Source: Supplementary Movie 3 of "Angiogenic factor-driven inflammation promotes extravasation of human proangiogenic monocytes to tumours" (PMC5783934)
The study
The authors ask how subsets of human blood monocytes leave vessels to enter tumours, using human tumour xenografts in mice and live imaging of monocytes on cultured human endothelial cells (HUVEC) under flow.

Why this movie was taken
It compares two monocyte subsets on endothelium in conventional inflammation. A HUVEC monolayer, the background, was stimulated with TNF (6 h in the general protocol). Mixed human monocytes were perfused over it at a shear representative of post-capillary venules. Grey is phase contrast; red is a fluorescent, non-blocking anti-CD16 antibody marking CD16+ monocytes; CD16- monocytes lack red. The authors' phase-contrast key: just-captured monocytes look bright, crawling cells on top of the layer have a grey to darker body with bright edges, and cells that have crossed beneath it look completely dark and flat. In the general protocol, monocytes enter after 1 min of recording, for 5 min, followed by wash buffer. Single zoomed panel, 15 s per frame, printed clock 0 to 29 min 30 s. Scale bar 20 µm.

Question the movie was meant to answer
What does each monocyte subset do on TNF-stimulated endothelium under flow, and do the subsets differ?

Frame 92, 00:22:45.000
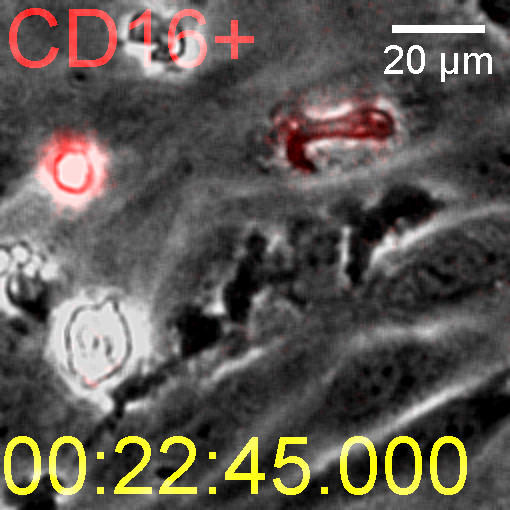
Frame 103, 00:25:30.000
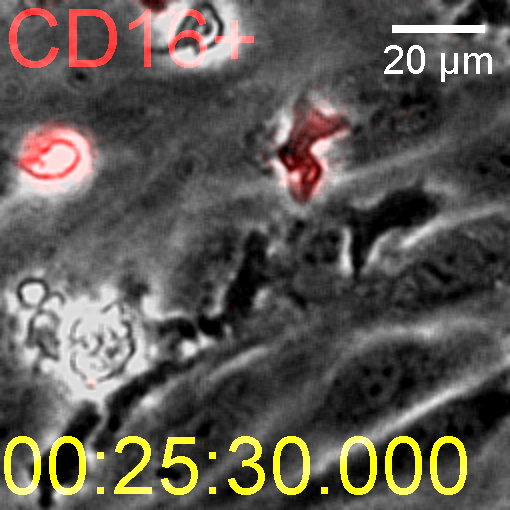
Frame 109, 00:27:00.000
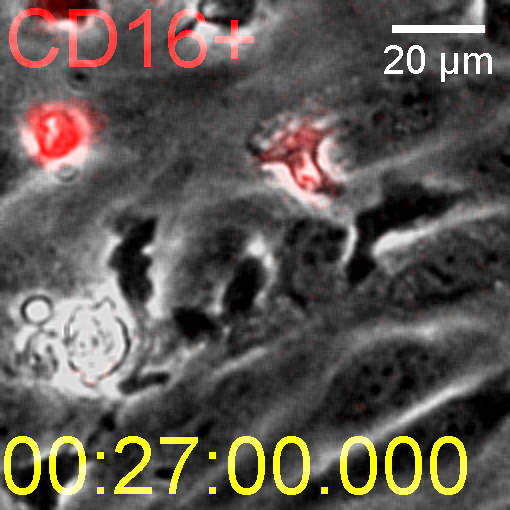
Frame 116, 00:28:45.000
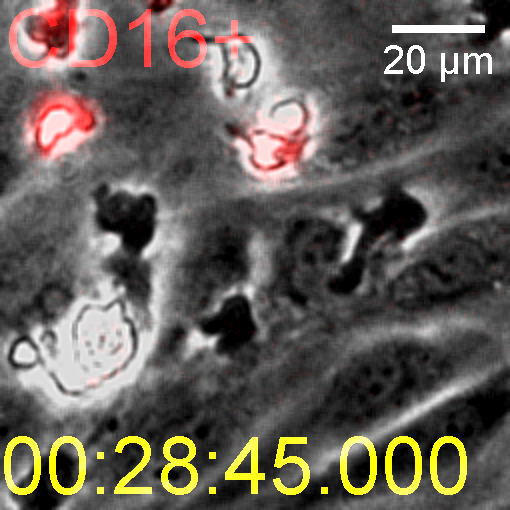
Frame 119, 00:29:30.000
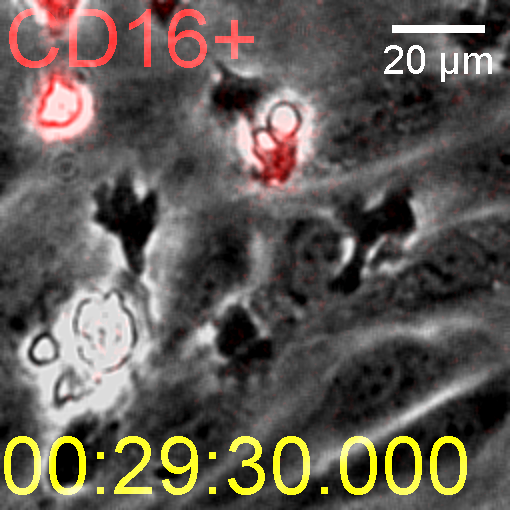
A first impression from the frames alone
A blebbing monocyte balloons around the large rounded cell, then shrinks within about a minute. Seen: after about 20 min of repeated blebbing beside the large rounded cell, the unlabelled monocyte forms a smooth, pale, bright lobe by 27:45. The lobe curves around one flank of the large cell through 28:45. By 29:30 only small ringed profiles and a grey-dark patch remain. Inference: this could be a giant contractile bleb, a phagocytic or trogocytic cup on an abnormal endothelial cell, or lytic swelling followed by collapse. The notes describe swelling and then shrinkage but do not explain why this cell alone behaves this way. Overlapping phase halos make the outline uncertain.

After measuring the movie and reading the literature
A monocyte rounds up beside a rounded cell
A white blood cell that touches a large rounded cell turns from flat and grey to rounded and bright and then shrinks from view, a shape switch that other crawling cells in the same movie also make without such contact; whether it swells at all cannot be measured here.

What cannot be tested comes first: there is no membrane, endothelial or death label and no depth information, and the movie ends during the event. Cause is therefore inference, and this is one event in one cell.

The event is there. From 27:15 a smooth pale profile appears on the left flank of the large rounded cell, lengthens to 28:45, then narrows to a small ringed wedge at 29:30. The endothelium does not move and no frames repeat. The smooth interior is mostly display clipping.

Whether the cell swells is undecided. The grey patch just before covers about 66 µm². Minimal outlines of the lobe give 41-80 µm², maximal ones 97-113. The bright body at this flank at about 6 min was 64-87, but four isolated monocytes outlined in the same way were only 40-62. My first conclusion that size rules out swelling was too strong; 'ballooning' is simply not demonstrated.

What does make the event ordinary is its history and its company. Three bright phases occur at this flank, separated by grey or dark ones, though the field edge hides the cell for several minutes and its identity there is inferred. In this movie the dark-to-bright return is seen in 3 of 3 crawling cells that I followed: this one, a CD16+ cell, and an unlabelled cell at the top. That last cell is the best control: with no large rounded cell beside it, it goes from dark to a smooth bright profile between 28:00 and 28:45 and is largely dark again 15 s later. The premise that only the flank cell behaves like this is wrong for this movie. I do not extend it to others: in Supplementary Movie 4 a cell turns from bright to dark, but the later bright body may be a neighbour, and no lobe was seen on its rounded cell in the frames viewed.

The most likely account is a monocyte that rounds up while pressed against a cell already rounded before monocytes arrived, then flattens or slips from view (about 0.70). A large bleb, a brief cup and lytic swelling remain open at lower odds. The red speckle on the large cell is highest late, but is there at the first frame and overlies clipped grey.

The source paper gives the phase key, and Supplementary Fig. 6a shows bright, dark-grey, then bright-bodied phases in one monocyte. Fig. 3, Fig. 5 and Supplementary Fig. 7 show no such contact. A static monocyte-HUVEC study saw a sub-minute nuclear change without reversal, a different readout. Little is left as new: one contact of uncertain cause.

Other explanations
1. Large contractile bleb. For: smooth arc, lobulated cell beforehand, maximal outline larger than the patch. Against: in minimal outlines the lobe replaces the cell body rather than adding to it (66 to 41-80 µm²). No membrane or cortex label, so not testable. About 0.13.
2. Phagocytic or trogocytic cup. For: curved apposition; large cell dented and shifted; red speckle on the large cell higher late (window mean 0.24-1.18 in sampled frames outside the entry period before 108; 1.20-1.81 at 108-119; background EC 0.26-0.49 at 108-119). Against: one flank only, retreat within about a minute, no piece seen to leave; red is on the large cell at frame 1, and the layer lies over clipped grey. No endothelial label. About 0.07.
3. Lytic swelling and collapse. For: maximal outlines larger than reference cells, and a small remnant at 119. Against: an organised edge remains; earlier bright phases were survived if it is one cell. No death dye, so not testable. About 0.04.
4. Lobe belongs to the large cell or a third cell. For: shared halo hides the border at 113-116; a ringed body is always close. Against: separate contour at 110-112. About 0.06.

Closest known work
Nearest: PMC5783934 (source, opened in passages and figures): same assay; Supp. Fig. 6a pictures bright, dark-grey, bright-bodied change in one monocyte. Left as new: only repeated switching, and one instance of it against a rounded cell, uncommented in the parts I read.
PMC12091226 (opened in passages): monocytes on HUVEC, static; nuclear stain goes from bright/circular to dim/meandering in under a minute, and no reverse transitions were observed. Similar speed; different readout; phase brightness does reverse here.
PMC4807848 (opened in passages): rapid spread-to-rounded change stores surplus surface in bleb-like protrusions; a general cell model, not monocytes.
PMC12523990 (opened, one passage): CD14+CD16- monocytes return from below TNF-activated HUVEC under flow, tracked at 15 min intervals; crossing and return are not shown here.
PMC8485030 (abstract opening only): patrolling monocytes remove damaged endothelial cells; the cell here lacks CD16 signal.
The trogocytosis search returned nothing on monocytes nibbling endothelium.

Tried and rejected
Drift or spliced frames as cause: rejected.
Size argument against swelling: weakened on recheck. Maximal outlines and smaller reference cells go against it, so size no longer refutes swelling.
Repeat in Movie 4: withdrawn after frame-by-frame view.
Dye transfer: lobe box red mean at most 0.6 with 0-12 pixels over threshold; a faint speck lies near the wedge at 117-119, and red on the large cell is highest late. Neither can be told from noise or display overlay.
Reverse crossing from the dark phase at 92-97: dark area 40-52 µm² is gone by 103; phase contrast cannot separate withdrawal from flattening on top.
Automatic segmentation inside the merged halo was not reliable.

